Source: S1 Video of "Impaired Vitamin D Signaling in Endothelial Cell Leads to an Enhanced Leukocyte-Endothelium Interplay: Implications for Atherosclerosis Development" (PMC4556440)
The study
The authors lower VDR in a human endothelial cell line (EA.hy926) with a lentiviral shRNA and test what this does to the cells and to their interactions with leukocytes. They also study mice lacking VDR in an atherosclerosis model.

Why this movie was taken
It is the control for a flow chamber assay. Human peripheral blood mononuclear cells (PBMC) are passed over a monolayer of control endothelial cells; a companion movie shows the VDR knockdown cells. The control is probably the line carrying the control shRNA (shc002), but the caption says only "control endothelial cells". The paper describes a 40x objective on an inverted microscope with a video camera, one field of view, recorded over 5 min. No fluorescent marker is described; the orange colour is not explained. Single panel, with no labels, clock or scale bar. The time span of this clip and the flow direction are not stated; many frames are repeats (about 450 distinct of 1798).

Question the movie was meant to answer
How do leukocytes behave when they flow over a control endothelial monolayer, and do any interact with it?

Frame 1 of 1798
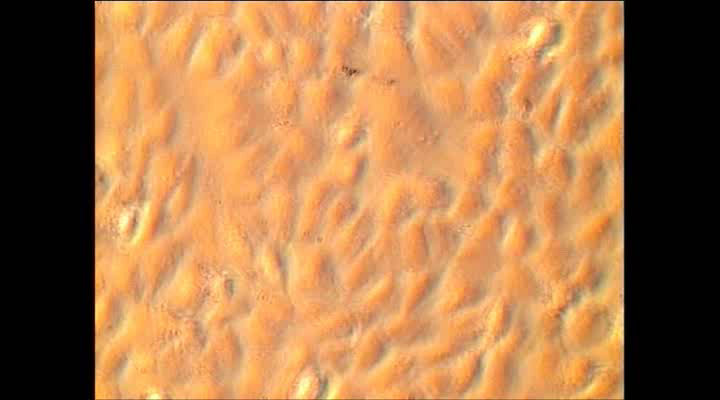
The endothelial cells form a closed sheet, the human EA.hy926 line standing in for the inner lining of a vessel. They lie packed edge to edge with no clear bare gaps, many elongated, and relief-like contrast shows thicker cell bodies, probably bulging over nuclei, between thinner margins. Granular patches are probably vesicles or other organelles in some cells.

The other partners are PBMC, mainly lymphocytes and monocytes, carried over this sheet by flow. In vessels generally, endothelial selectins and VCAM-1 form short-lived bonds that slow passing leukocytes into rolling; chemokines then activate leukocyte integrins, which bind ICAM-1 and VCAM-1 firmly enough to resist shear. Resting endothelium displays few of these adhesion molecules, while NF-κB signalling raises them. VDR can dampen NF-κB in other cells, so the assay asks whether endothelial VDR sets how readily leukocytes are caught. These control cells supply the baseline.

At this moment the monolayer looks intact, and no leukocyte can be identified with confidence. A few compact, highly refractile bodies stand above the sheet. They could be leukocytes already attached, or endothelial cells rounded up for division or death; a single frame cannot separate these, nor show whether flow has begun.

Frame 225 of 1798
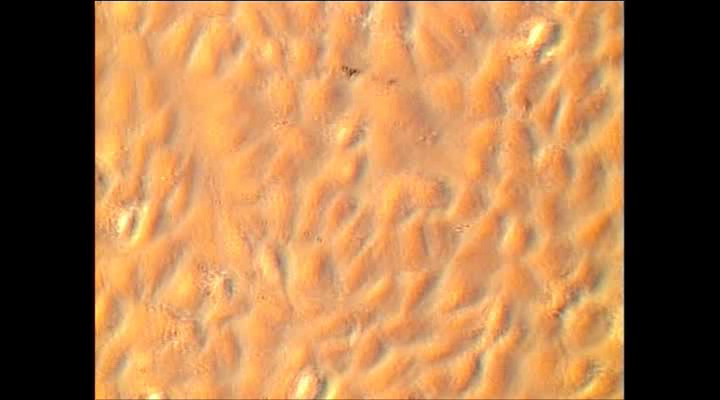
PBMC are now being carried over the control endothelium, and none is caught. From about frame 49 faint paired streaks cross the sheet, all in the same direction, so flow is running. One compact cell can be followed: it enters near frame 118 and crosses nearly the whole field in about 15 frames without pausing. Each passing cell appears doubled, probably because two video fields are merged.

The compact cell and the fainter, longer streaks probably differ in height. Fluid in a chamber moves slowest next to the wall, so a sharper, slower cell is likely nearer the endothelium, and the blurred ones higher up. Only the lower cells can reach selectins or VCAM-1.

No new round body is left on the sheet, and the endothelial cells keep their outlines and contacts. The refractile bodies stay in place, so they are not rolling leukocytes. They are probably rounded endothelial cells, although PBMC that had already adhered firmly would also hold still. Passage without capture would fit endothelium presenting few adhesion molecules, which are not measured here.

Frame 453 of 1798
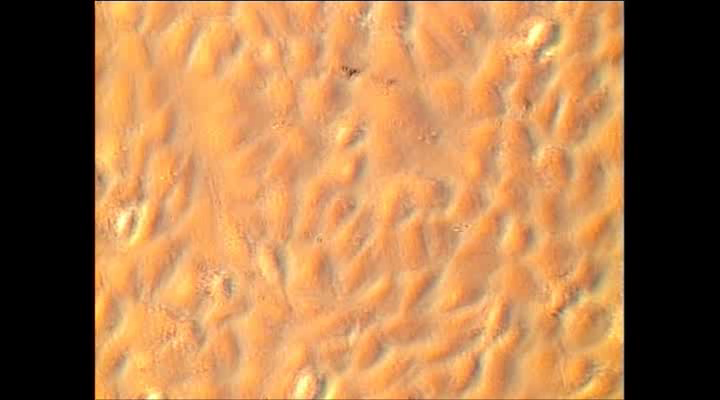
PBMC cross the control endothelium in numbers, and it stops none of them. At least ten can be followed from frame to frame over this stretch, all in the same direction, each crossing the field in roughly 9 to 18 frames. One entering near frame 391 passes right across the middle of the sheet by about frame 406. Fainter, longer streaks cross faster still.

The spread of speeds fits flow that is slowest near the wall, with the sharper, slower cells probably passing closest to the endothelium. None of those followed pauses, which tethering by selectins or VCAM-1 would cause even if brief. In other flow assays rolling cells move far below the speed of the nearby fluid and persist as cells creeping along the endothelium; none does so here. Too few bonds to hold them against shear would explain this, though cells passing just out of reach would look the same.

The sheet stays closed, its cells keep their contacts, and the refractile bodies remain fixed in place. The slightly crisper granules are probably a change in video quality, not endothelial activation.

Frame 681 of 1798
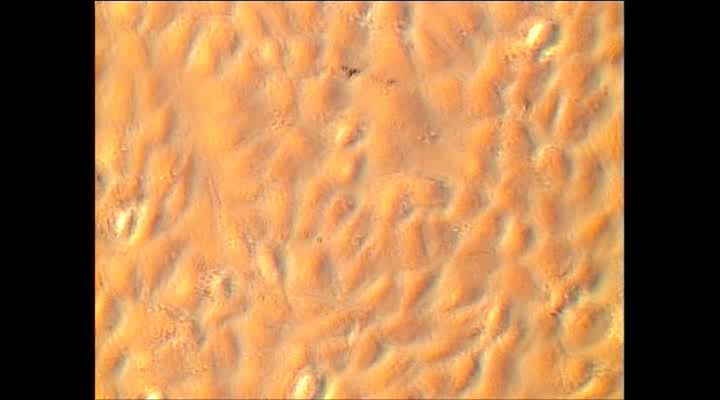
PBMC keep passing over the control endothelium without being captured, but they come in small groups with quiet spells between. Four are clear: two in the group near frames 463 to 481, one near 586 to 598, and one that enters near frame 649 and crosses the sheet in about 14 frames. None pauses or leaves a round cell behind. The uneven arrival probably reflects how the suspension was delivered, not a change in the endothelium.

The refractile bodies neither move across the sheet nor spread. In other flow assays, monocytes and activated lymphocytes that arrest firmly often flatten and crawl within minutes, so this stillness leans slightly toward rounded endothelial cells. The argument is weak, because the real time covered is unknown and some arrested leukocytes stay round and still.

The steady endothelial margins give no sign of contraction or junction opening, but they do not reveal adhesiveness: endothelium can raise E-selectin or VCAM-1 without an immediate change of shape. Low adhesiveness, or PBMC passing beyond the reach of the surface molecules, both remain possible.

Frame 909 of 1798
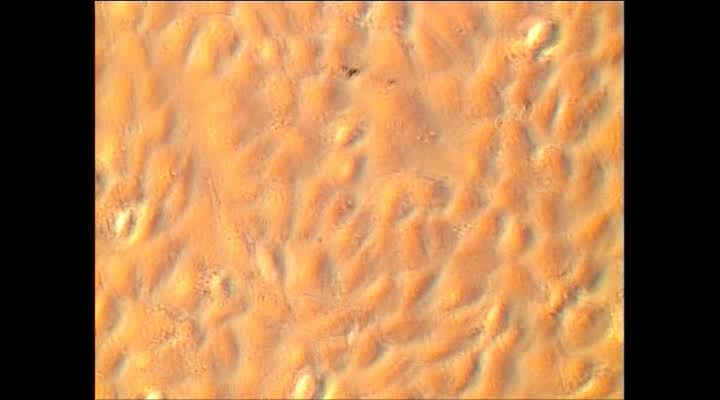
PBMC continue to stream over the control endothelium, and the slowest so far is still moving freely. Near frame 898 a compact, sharp cell enters along the margin of the field and covers over a third of its width in about 9 frames. Longer, fainter doubled streaks cross at about the same moments several times faster. The contrast fits one cell close to the wall, where fluid is slow, and others higher in the stream.

The slower cell may be near enough to touch the endothelium, but it advances without stopping, so its pace may simply be that of fluid near the wall; selectin bonds need not be involved. Four other cells can be followed across the sheet in this stretch, and again none rolls or stays.

Halfway through the clip, no leukocyte has been seen to stay bound. If some of these PBMC reach the surface, any bonds they form are probably too few or too brief to hold them, as expected of unactivated endothelium. The sheet itself did not visibly change: cells keep their margins and contacts, granule clusters stay within the same cells, and the refractile bodies neither roll nor detach.

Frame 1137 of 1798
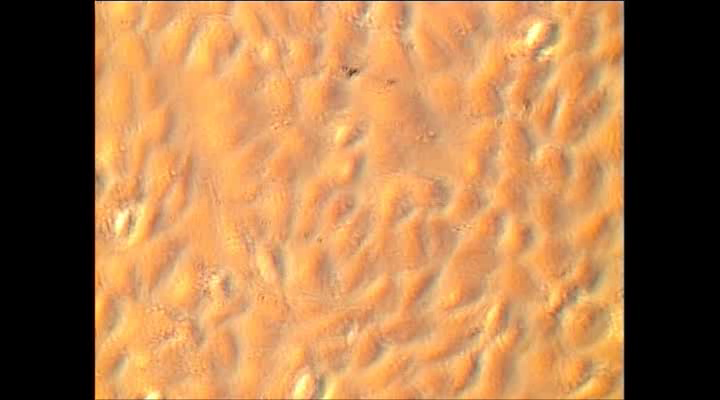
The control endothelium again lets PBMC pass without capturing any. The slow cell already over the sheet travels on to the downstream edge by about frame 919. Near frames 970 to 988 two compact cells cross together on separate paths, each taking about 15 to 20 frames for the field. Many fainter, faster streaks also cross. Traffic then thins toward the end of the stretch, and no new round cell remains.

The passing cells show that flow is on and that its direction is steady, yet the endothelial cells keep their margins, contacts and orientations. That is expected: in other flow studies endothelial alignment is followed over many hours, up to a day (PMC3164210), so a recording of about 5 min or less should show no such remodelling.

The refractile bodies hold their places against this flow, so they are attached or part of the sheet. If they are endothelial cells rounded for division, their stillness is no surprise, because mitosis usually lasts tens of minutes or longer. The growing number of passages without capture fits a weakly adhesive, unactivated surface.

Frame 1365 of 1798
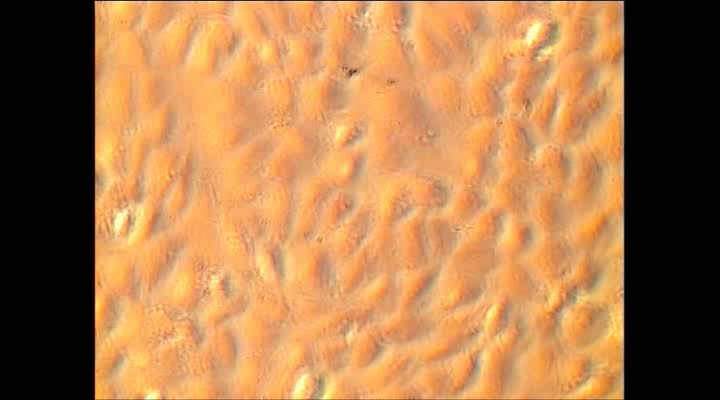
The control endothelium has still captured no PBMC three quarters of the way through the clip, although at least six more can be followed across it. They differ in speed more than twofold: near frame 1222 one cell crosses in about 10 frames while another, passing along the sheet's margin, takes about 20. Both keep going and leave nothing behind. As before, the slower cell is probably nearer the wall. The field then seems empty of passing cells from about frame 1312.

Firm arrest is cumulative: in other flow assays, leukocytes held by activated integrins on ICAM-1 or VCAM-1 usually stay, so even captures missed as they happened should have left round cells on the sheet. None has appeared. None of the cells followed pauses either, which argues against frequent tethering, although a very short hold could still go unseen.

A baseline this low leaves room to detect more adhesion after VDR loss, but almost none to detect less. How many of the passing PBMC come within reach of the endothelium is unknown, and one field cannot link the low baseline to VDR.

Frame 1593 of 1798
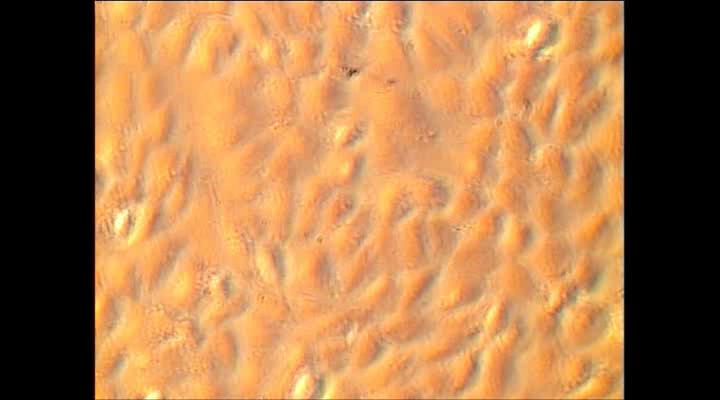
The control endothelium still captures no PBMC as they pass over it. Most crossings in this stretch are faint, stretched double streaks that last only a few frames, so these cells are probably well above the sheet in faster fluid. Two can be followed further, near frames 1417 to 1426 and 1552 to 1561. They keep to straight paths in the same direction as before and cross the field in about 10 to 12 frames.

Such paths are those of cells carried by the fluid. In other flow assays, selectin-bound cells roll far more slowly and would stay recognisable for much longer. The absence of rolling or arrest fits few effective bonds under shear, but this stretch is a weak test of the endothelium, because none of its clearly followed cells is among the slow ones likely to pass nearest the wall.

The monolayer did not visibly change: its cells keep their contacts, and the refractile bodies remain fixed.

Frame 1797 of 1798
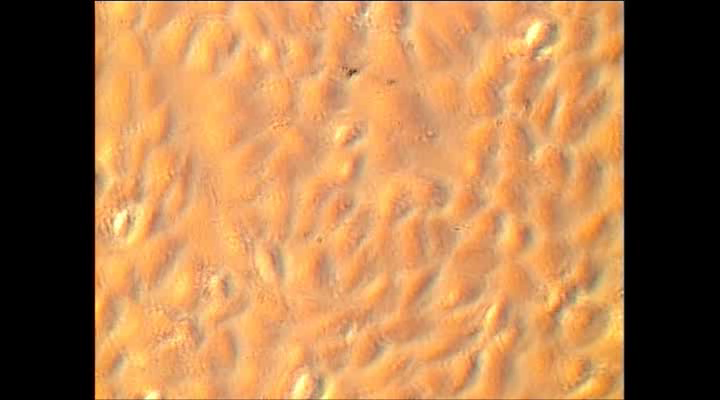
The control endothelium reaches the end of the clip without capturing a PBMC, although a closely spaced group passes over it. Between about frames 1726 and 1747 three compact cells follow one another across the sheet, two along neighbouring paths and one near the opposite margin, each in roughly 11 to 16 frames. An earlier cell crosses near frame 1597. All move in the one flow direction, none slows, and no round cell stays behind.

The endothelium therefore shows no sign of slowing them into rolling, the step that in other systems gives chemokines time to activate leukocyte integrins. Too few selectin or VCAM-1 bonds under shear probably explains this, but passage above the reach of those bonds remains possible.

The monolayer kept its contacts, and its refractile bodies stayed attached throughout, so their identity stays open. The clip supports a baseline of free passage with no visible stable adhesion in this field; whether VDR maintains it depends on the knockdown comparison.

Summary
PBMC streamed over the closed control endothelium from about frame 49 almost to the end, and none was seen to roll or stop. At least 34 could be followed across the field, all in one direction, and many fainter streaks crossed too. Most of those followed took about 8 to 25 frames to cross; real time is not shown. The sharper cells were slower and the blurred streaks faster, as expected if the sharper ones passed nearer the wall, where fluid is slow. In vessels generally, endothelial selectins and VCAM-1 slow passing leukocytes, and activated integrins then arrest them on ICAM-1 and VCAM-1. Free passage fits too few effective bonds under shear, or cells travelling above their reach.

The endothelial cells kept their neighbours and opened no gaps. The refractile bodies held their places in the sheet. Three measured ones looked slightly longer and brighter by the end, by about 10 to 20%; because the change was shared, a slow focus change is more likely than separate cell events.

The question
The movie largely answers this for visible behaviour: over control endothelium, PBMC pass freely. No round cell is added between frames 1 and 1797, and no followed cell pauses or creeps along the sheet. Because firm arrest accumulates, this is good evidence against frequent stable adhesion in this field. It is weaker against very brief tethers, and the number of PBMC that truly touched the surface is unknown, as their height was not measured. PBMC already attached at frame 1 cannot be excluded. In the companion knockdown movie, about three times as many cells can be followed (101 against 34), and the slowest cross at about half the speed of the slowest control cells, also without a clear new arrest. That could mean more contact with the endothelium, but cell number, height and flow rate were not shown to match, so the two movies alone do not prove that VDR keeps adhesion low.

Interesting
1. Passing cells differ severalfold in speed: near frame 898 a sharp cell moves slowly while blurred streaks pass much faster. The speed difference is clear; height as its cause is probable. Imaging labelled PBMC at known heights, with selectin or VCAM-1 blockade, would separate slow near-wall fluid from weak bonds.

2. Granules are concentrated in some endothelial cells and sparse in others, and in two clusters toward the downstream side their arrangement changes gradually through the clip, more than the texture of a smoother cell does. This could reflect vesicle traffic, lysosomes, lipid or stress. Uneven content is fairly certain; rearrangement is likely but modest, because focus and video quality also change. Live lysosome, lipid and von Willebrand factor labels could test it.

3. The refractile bodies resist the flow throughout. They could be endothelial cells dividing or dying, or PBMC attached earlier. That they are attached is fairly certain; their identity is not. CD45 and VE-cadherin staining, with DNA and caspase-3 markers, would separate these.

